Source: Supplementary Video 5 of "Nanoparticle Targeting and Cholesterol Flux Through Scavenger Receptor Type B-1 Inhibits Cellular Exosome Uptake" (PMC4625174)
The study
The authors work with cultured human A375 melanoma cells and ask how a synthetic, gold-cored nanoparticle mimic of high-density lipoprotein (HDL NP), which binds the cholesterol-handling receptor SR-B1, affects that receptor and the cells' uptake of exosomes (small secreted vesicles).

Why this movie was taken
It is a control for the movies of nanoparticle-treated cells. A375 cells stably expressing a GFP-SR-B1 fusion protein were treated for 24 hours with exosomes isolated from melanoma cells; no nanoparticles are described for this movie. It is live confocal fluorescence imaging, one panel, shown in greyscale; the bright signal is GFP-SR-B1. The exosomes have no separate channel here. Images were taken every 2 s for 2 min (61 frames), after the 24-hour treatment, so the addition of exosomes is not filmed. No clock or scale bar is printed, and no scale is stated for this movie.

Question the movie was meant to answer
In cells treated with exosomes alone, how is GFP-SR-B1 distributed, and how do the GFP-SR-B1 domains move over two minutes?

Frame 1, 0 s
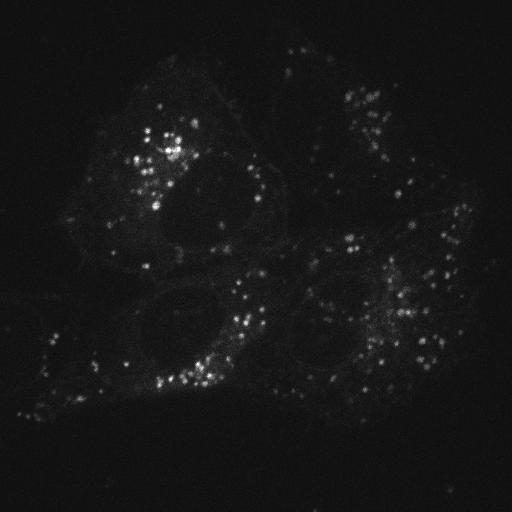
These A375 melanoma cells carry SR-B1, a two-pass membrane receptor that binds HDL and moves cholesterol between lipoprotein particles and the plasma membrane. In other cells it gathers in cholesterol-rich membrane domains and also passes through endosomes. Exosomes are cholesterol-rich too, and their uptake depends on membrane lipid organisation, so the study asks whether occupying SR-B1 with an HDL mimic changes the receptor's behaviour and blocks uptake. This control shows the receptor after 24 hours with exosomes alone, and the two minutes of imaging test how freely its domains move.

At the start, GFP-SR-B1 is concentrated in many discrete puncta in a group of about four neighbouring cells. The puncta crowd into the cytoplasm beside the nuclei, which stand out as dark ovals that largely exclude the receptor, and others scatter toward the cell margins. Only a weak, diffuse signal fills the cytoplasm and traces some cell edges and nuclear rims, probably receptor in the plasma membrane and in the ER, where it is made. The juxtanuclear clusters suggest endosomes or lysosomes, but a single optical section without an organelle marker cannot exclude domains on the surface above or below. The exosomes are unlabelled, so no punctum can be assigned to their cargo, and mobility cannot be judged yet.

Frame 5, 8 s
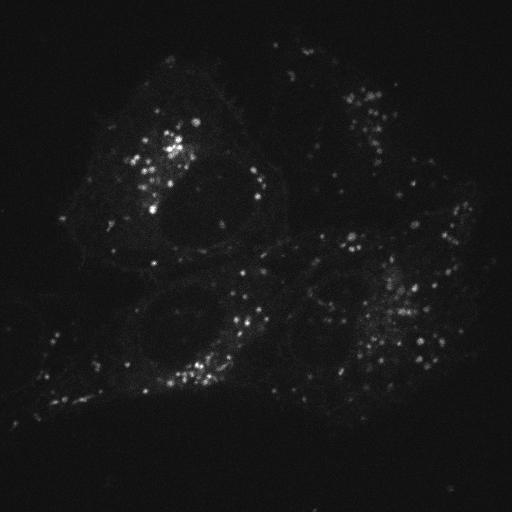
Within eight seconds the receptor-bearing structures are clearly mobile, but unequally so. Most GFP-SR-B1 puncta, including those packed beside the nuclei, only jostle in place and keep their local arrangement, as the short row along one nucleus does. That fits organelles held in crowded cytoplasm or tethered to the cytoskeleton. A minority make progressive runs. One faint, elongated punctum travels over successive frames toward the border between the central cells, and another leaves the juxtanuclear cluster of the lower cell and moves along its margin toward the tapering process. In that process, puncta line up and stretch along its axis, perhaps tubular carriers or vesicles smeared by moving during the scan.

Such directed movement suggests motor-driven transport of vesicles, probably along microtubules, and favours endosomal compartments over surface domains for these movers, though neither tracks nor membrane is labelled. Puncta that fade or appear may simply cross the optical section, so they are not evidence of fusion or internalisation.

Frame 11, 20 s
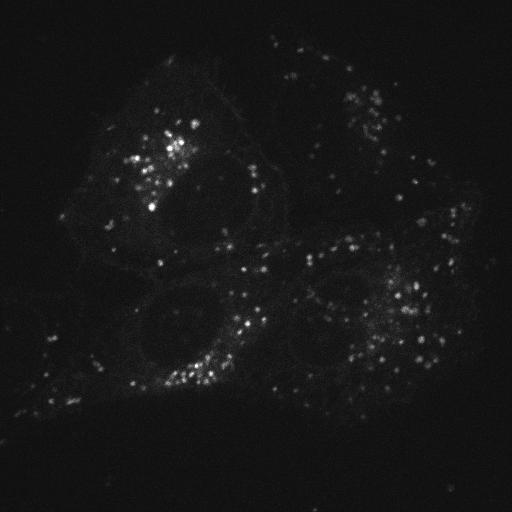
Receptor-bearing compartments now show stop-and-go traffic, while the main juxtanuclear clusters keep their overall positions. Along the upper edge of the lower-right cell, a compact group of GFP-SR-B1 puncta gives way to a string, mostly between 16 and 18 s, and puncta in the neighbouring cell above spread along its outer margin. Travel in file suggests motors pulling vesicles along shared tracks, probably microtubules. The punctum that headed for the lower cell's process stops from about 10 s and then fades in place at 20 s, while a second punctum comes out from deeper in the cell and reaches the margin just ahead of it by 18-20 s. So this is one parked vesicle and one newcomer, not a single vesicle setting off again.

The short row beside the upper nucleus loosens: one punctum shifts away, a faint thread links the row at 10-12 s, and a punctum then returns toward the top one. The thread could be a membrane tubule or motion blur. Near the border between the central cells, one blurred punctum resolves into two, which could be fission or just two neighbours separating. Another sharpens from haze beneath the upper nucleus, probably by moving into focus.

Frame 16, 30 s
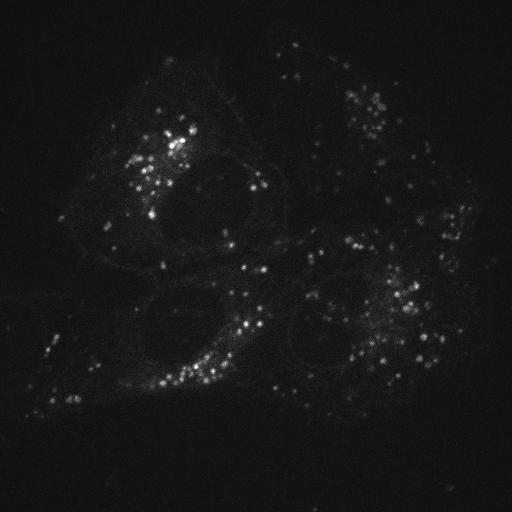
The receptor-bearing compartments keep meeting and parting without visibly merging. At the border between the central cells, a third GFP-SR-B1 punctum joins a stationary pair by 22 s, stays beside it until about 26 s, and by 30 s it has moved off. That fits a brief encounter between endosomes, but vesicles passing at different depths would look similar. Just above, an elongated punctum runs along the border from 26 to 28 s, then slows and fades. Yet another nearby pair holds its place throughout, so mobility varies between neighbouring compartments.

The brightest punctum of the upper cell's cluster stays put at the nuclear edge until about 24 s, then creeps along that edge, away from the cluster, and begins to dim by 30 s. It is slower than the motor-driven dashes elsewhere, and it may also be leaving the focal plane. The row on the other side of the nucleus loosens into a triangle, with a faint thread near its top from 26 s.

In the lower cell's process, one streak resolves into two rounded puncta, so it was probably neighbouring vesicles rather than a tubule. The juxtanuclear clusters persist.

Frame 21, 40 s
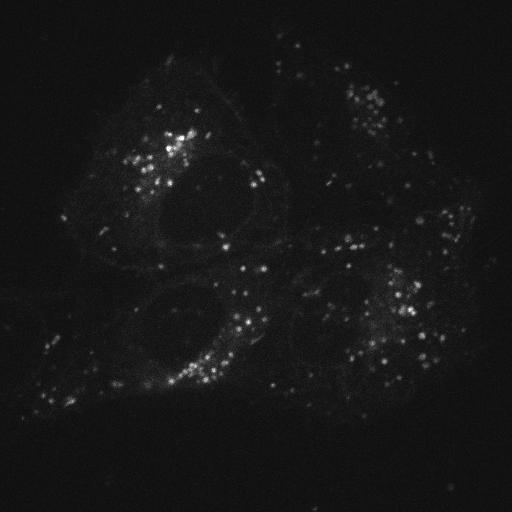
The receptor-bearing compartments are moving in depth as well as along the section. A bright GFP-SR-B1 punctum at the nuclear end of the upper cell's cluster blurs by 32 s and is gone by 34 s, while neighbouring puncta stay bright. That fits a vesicle leaving the focal plane, not bleaching or loss of receptor.

Along the upper edge of the lower-right cell, one punctum leaves the compact group and moves toward the central border, mostly between 36 and 38 s, then stops in line with others. This again suggests motor-driven runs along a shared track.

The triangle beside the upper nucleus rearranges until two members nearly touch at 38 s, yet all three remain distinct at 40 s. They may be tethered or confined together, with no evidence of fusion. In the lower cell's process, puncta string out at 34 s and then regroup. The main juxtanuclear clusters persist throughout.

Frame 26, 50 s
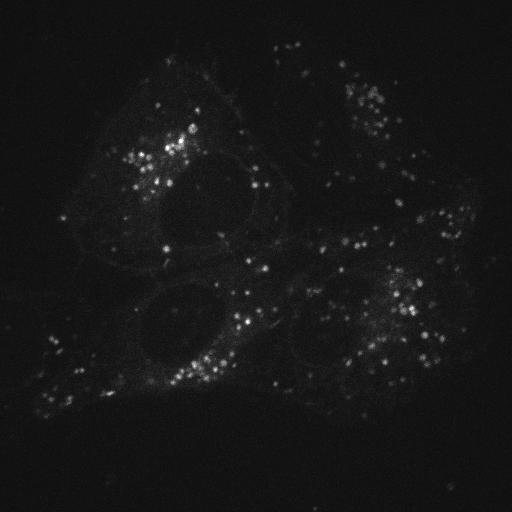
Receptor-bearing compartments keep exchanging neighbours, and one pair now meets closely enough to look like a single object. Along the upper edge of the lower-right cell, one GFP-SR-B1 punctum moves toward the next in file by 42 s, waits beside it, and by 50 s the two overlap as one brighter, slightly elongated spot. Docking or fusion is possible, but so is simple overlap below the resolution limit.

Beside the upper nucleus, the pair that nearly touched has separated and the triangle opens until 46 s, so that contact was transient. Beneath that nucleus, a bright punctum dims from 46 s and is lost by 48-50 s, while another farther along sharpens from haze. Both probably changed depth. Between them, a faint, curved carrier advances along the cell's lower margin until 46 s. At 48 s an elongated spot stands well ahead, close to the sharpening punctum, but haze was already there. This could be one fast, motor-driven run or a second compartment coming into focus. The juxtanuclear clusters still hold their overall positions.

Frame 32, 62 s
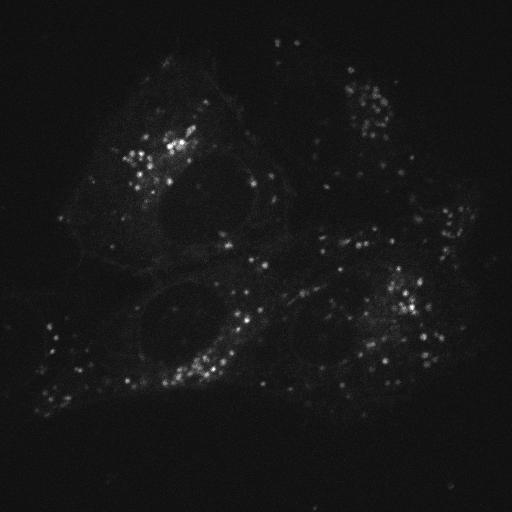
Brief contacts between receptor-bearing compartments again come apart. The two GFP-SR-B1 puncta that overlapped along the upper edge of the lower-right cell are separating by 52 s and clearly distinct at 54 s, which favours docking or overlap in depth over lasting fusion, although fusion followed by fission would look similar.

The trio beside the upper nucleus breaks up. Two members nearly touch at 56 s, then one runs away from the other along the cell's outer cytoplasm, another shifts outward, and the third stays at the nuclear edge, as expected if each vesicle engages its own motors. At the cell's lower margin, the punctum that had sharpened meets the elongated carrier beside it: they form a single spot at 54 s, which stretches and fades by 60 s, so fusion and loss of focus are both possible. The bright punctum lost beneath the nucleus reappears in the same place by 60 s, which supports movement in depth.

Near the central border, a thin carrier advances slowly toward a file of puncta and reaches it by 62 s. It stays elongated throughout, so it is probably a real tubule rather than motion blur. A large compartment in the upper cell's cluster also elongates from 56 s, perhaps under motor pull. The juxtanuclear clusters persist.

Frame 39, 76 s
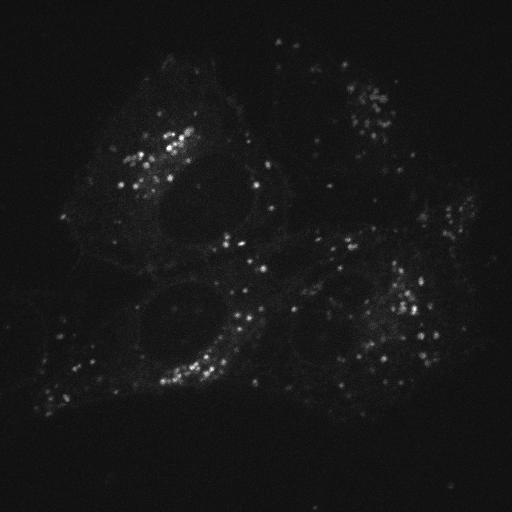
Receptor-bearing compartments now run in both directions, including back toward where they started. Beneath the upper nucleus, one GFP-SR-B1 punctum splits from its neighbours by 66 s, moves outward along the cell's lower margin, then appears to return by 72-74 s. A bright, stretched one departs the opposite way by 76 s. Such reversals suggest opposing kinesin and dynein motors on one vesicle or track, although the crowding makes individual identities uncertain.

The thin carrier near the central border lies against the file of puncta it had reached. By 66 s a bright body sits at the outer end of this joined structure, trailing a tail toward the file. By 68 s it is round, and it backs away along the lower-right cell's nuclear edge, still joined to the file by a thin arc at 70 s. The tubule may have been drawn into a vesicle, or a vesicle may have left the file along the same track; overlap hides which.

From the upper cell's cluster, one well-resolved punctum moves steadily outward from about 66 s, which suggests that the persistent cluster can still release cargo. Its elongated compartment becomes rounder again. The two outer members of the former trio separate in opposite directions.

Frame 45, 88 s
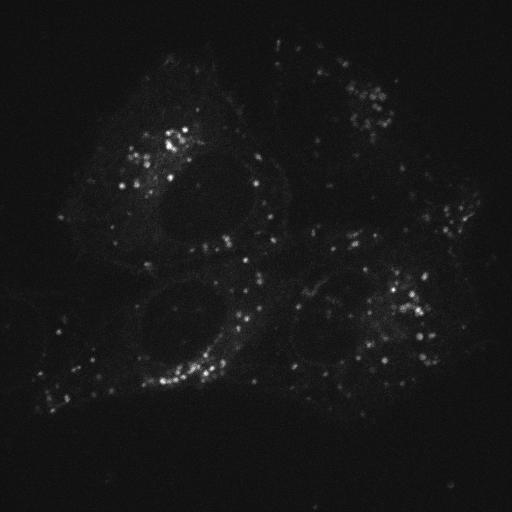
Receptor-bearing compartments keep pausing and reversing. On the side of the upper nucleus away from its main cluster, one GFP-SR-B1 punctum moves steadily along the nuclear edge from 76 to 82 s, slows, then heads back, mostly between 86 and 88 s. Its relative isolation makes this a clearer reversal than the earlier one, consistent with opposing motors on one vesicle. Beneath the nucleus, the stretched punctum creeps until 80 s, runs outward until 84 s, then stops. The neighbouring pair presses into one elongated spot but begins to look two-lobed again by 88 s, so there is no evidence of lasting fusion.

Beside the lower-right cell's nucleus, a faint group of puncta becomes threadlike by 78 s, and the thread persists, looking more continuous at 88 s. That duration favours a tubular compartment over motion blur, although a file of vesicles or ER remains possible.

The upper cell's cluster rearranges into a ring-like group, while its large end compartment fades, probably leaving focus. The cluster itself persists.

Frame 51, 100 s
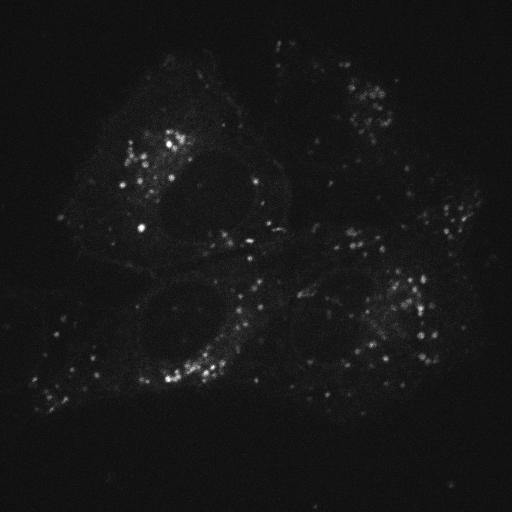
Receptor-bearing compartments continue to alternate pauses with runs. Beneath the upper nucleus, a GFP-SR-B1 punctum, probably the one that stopped after its outward run, brightens by 92 s and waits. It then dashes back along the lower margin between 94 and 96 s and slows. That again fits opposing motors on one vesicle, while the brightening is better explained by arrival in focus than by receptor loading. A thin, curved thread is left farther outward from 96 s and persists, so it is probably a tubule; the timing does not prove the vesicle pulled it out.

On the nucleus's opposite side, a faint spot at 96 s becomes one of the brightest by 98 s while moving obliquely inward. A large compartment has probably risen or sunk into the section.

Beside the lower-right nucleus, the thread shortens and the round punctum parked on the nuclear edge reaches it by 100 s, which could be contact or overlap. In the upper cell's cluster, an outlying punctum moves in to join one side of the ring at 94-96 s, but the gap inside stays open and the juxtanuclear clusters persist.

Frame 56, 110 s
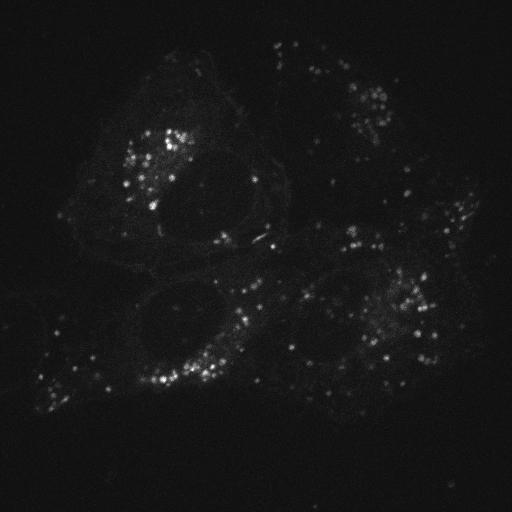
Receptor-bearing compartments now move inward and outward at once, and a slow mover joins the main traffic. The large GFP-SR-B1 compartment that appeared in the upper cell advances steadily toward the nuclear edge and juxtanuclear cluster, looking two-lobed by 110 s. Dynein pulling an endosome inward would fit, if microtubules converge there, but neither is labelled, and the second lobe may be a neighbour.

Beneath that nucleus, the punctum that dashed back reaches a stationary group by 102 s, then dims among its members from 106 s, so docking, fusion or loss of focus are all possible. Along the cell border, another creeps until 106 s, then runs outward.

The thin thread nearby keeps its shape until 108 s, then lies farther inward and oblique by 110 s, which favours a mobile tubule over ER. Beside the lower-right nucleus, the thread shrinks to a compact spot, through retraction or a change in depth. The upper cell's ring keeps its gap while its members shift, and the clusters persist.

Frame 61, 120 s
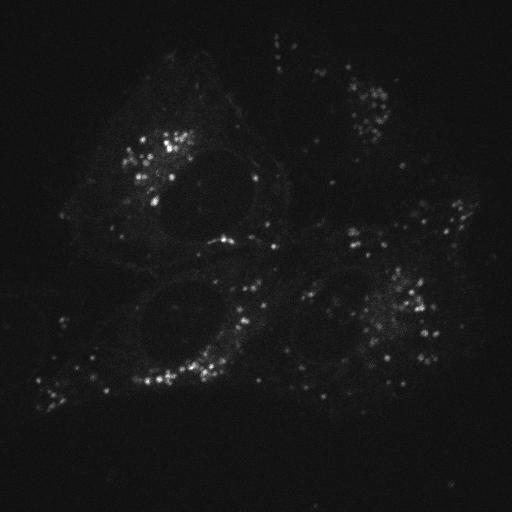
A tubular receptor carrier now runs inward and meets the stationary group beneath the upper nucleus. The thin GFP-SR-B1 thread runs along the cell's lower margin without changing much in length, reaches the group by 114 s and is largely lost there by 116 s, as the central punctum brightens. Rapid travel while elongated supports a mobile tubule, probably pulled along a microtubule. A round spot now sits just short of the group, where the thread's rear end had been, so part of the carrier may have retracted instead of merging. By 120 s a curved thread extends from the punctum's far side, so some of it may have passed through, or fused and re-tubulated; overlap cannot be excluded.

The punctum that left the upper cell's cluster, and then parked for about half a minute, returns between 108 and 116 s and stays paired with a neighbour. It is a well-isolated reversal, so compartments can leave the cluster area and come back. The large compartment stops at the nuclear edge, and the border punctum that ran outward is also parked.

Over two minutes with exosomes alone, SR-B1 thus keeps roughly half of its punctate signal in persistent juxtanuclear clusters and the rest scattered; most puncta shift only locally, and a minority make bidirectional, stop-and-go runs. Whether HDL NPs alter this requires the treated-cell movies.

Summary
SR-B1 is a membrane receptor that exchanges cholesterol with HDL. In these A375 cells, 24 hours into exosome treatment, GFP-SR-B1 sits mainly in discrete puncta, probably endosomes or lysosomes, with weak signal at cell edges and nuclear rims. Roughly half of the punctate signal lies in juxtanuclear clusters, which persist from 0 to 120 s while their members jostle and rearrange, as crowded or tethered organelles would. A typical punctum shifts by less than a fifth of its own apparent width between frames. A minority of receptor-bearing compartments travel in stop-and-go runs, probably driven by motors on microtubules: puncta string out in file along the upper edge of the lower-right cell at 16-18 s, one beside the upper nucleus reverses at 86-88 s, and another beneath that nucleus dashes back at 94-96 s. One leaves the upper cell's cluster at 66-76 s, parks, and returns at 108-116 s. Contacts are often brief; a pair overlapping at 50 s is apart by 54 s. Some carriers look tubular, including a thread that meets a stationary group beneath the upper nucleus at 110-114 s. Many appearances and losses probably reflect movement in depth.

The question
With exosomes alone, GFP-SR-B1 is mostly punctate, concentrated beside nuclei, with scattered peripheral puncta and little distinct surface signal; the frames at 0, 30, 62, 88 and 120 s show this pattern persisting. Its domains are mobile but unequal: most shift locally, while some run, pause and reverse, best seen at 16-18, 66-88, 94-96 and 108-116 s. The movie answers both parts clearly in descriptive terms, but only partly in mechanism. Without a scale or depth information, true speeds are unknown, and without markers the compartments are unidentified. It cannot by itself show what exosomes changed. The authors' caption reports no change in dynamics. Their untreated movie shows similar small puncta with comparable local shifts and runs, whereas in their HDL NP movie the puncta are larger, more tightly grouped and travel less relative to their size. These are single fields of unstated magnification, so the comparison is only suggestive.

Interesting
First, some SR-B1 carriers appear tubular. The thread beneath the upper nucleus at 96-114 s, and the one near the central border that stays elongated until it meets a file of puncta at 62 s, could be recycling tubules sorting receptor out of endosomes. I am moderately sure they are tubules, less sure of their role. Faster volumetric super-resolution imaging with SNX1 or Rab11 markers would test this.

Second, puncta reverse direction, most clearly beside the upper nucleus at 76-88 s and in the upper cell's cluster at 66-116 s. One vesicle may carry both kinesin and dynein; purified vesicles carrying both show runs, pauses and reversals [PMC10662051]. I am fairly sure of the reversals, but not of the motors. Labelled microtubules, nocodazole and dynein inhibition would test it.

Third, clusters persist while their members rearrange and while single puncta leave and return. They may be a pericentrosomal store exchanging cargo with the periphery. I am sure of the persistence and of one local excursion, and unsure of wider exchange. In endothelial cells one SR-B1 splice form is mainly at the surface and the other in endosomes and lysosomes [PMC11585690], and GFP may itself alter the receptor's sorting to exosomes in A375 cells [PMC4786789], so isoform and tag could contribute to this internal pattern. Photoactivating tagged SR-B1 in a cluster, with centrosome and LAMP1 markers, would reveal export and compartment identity.

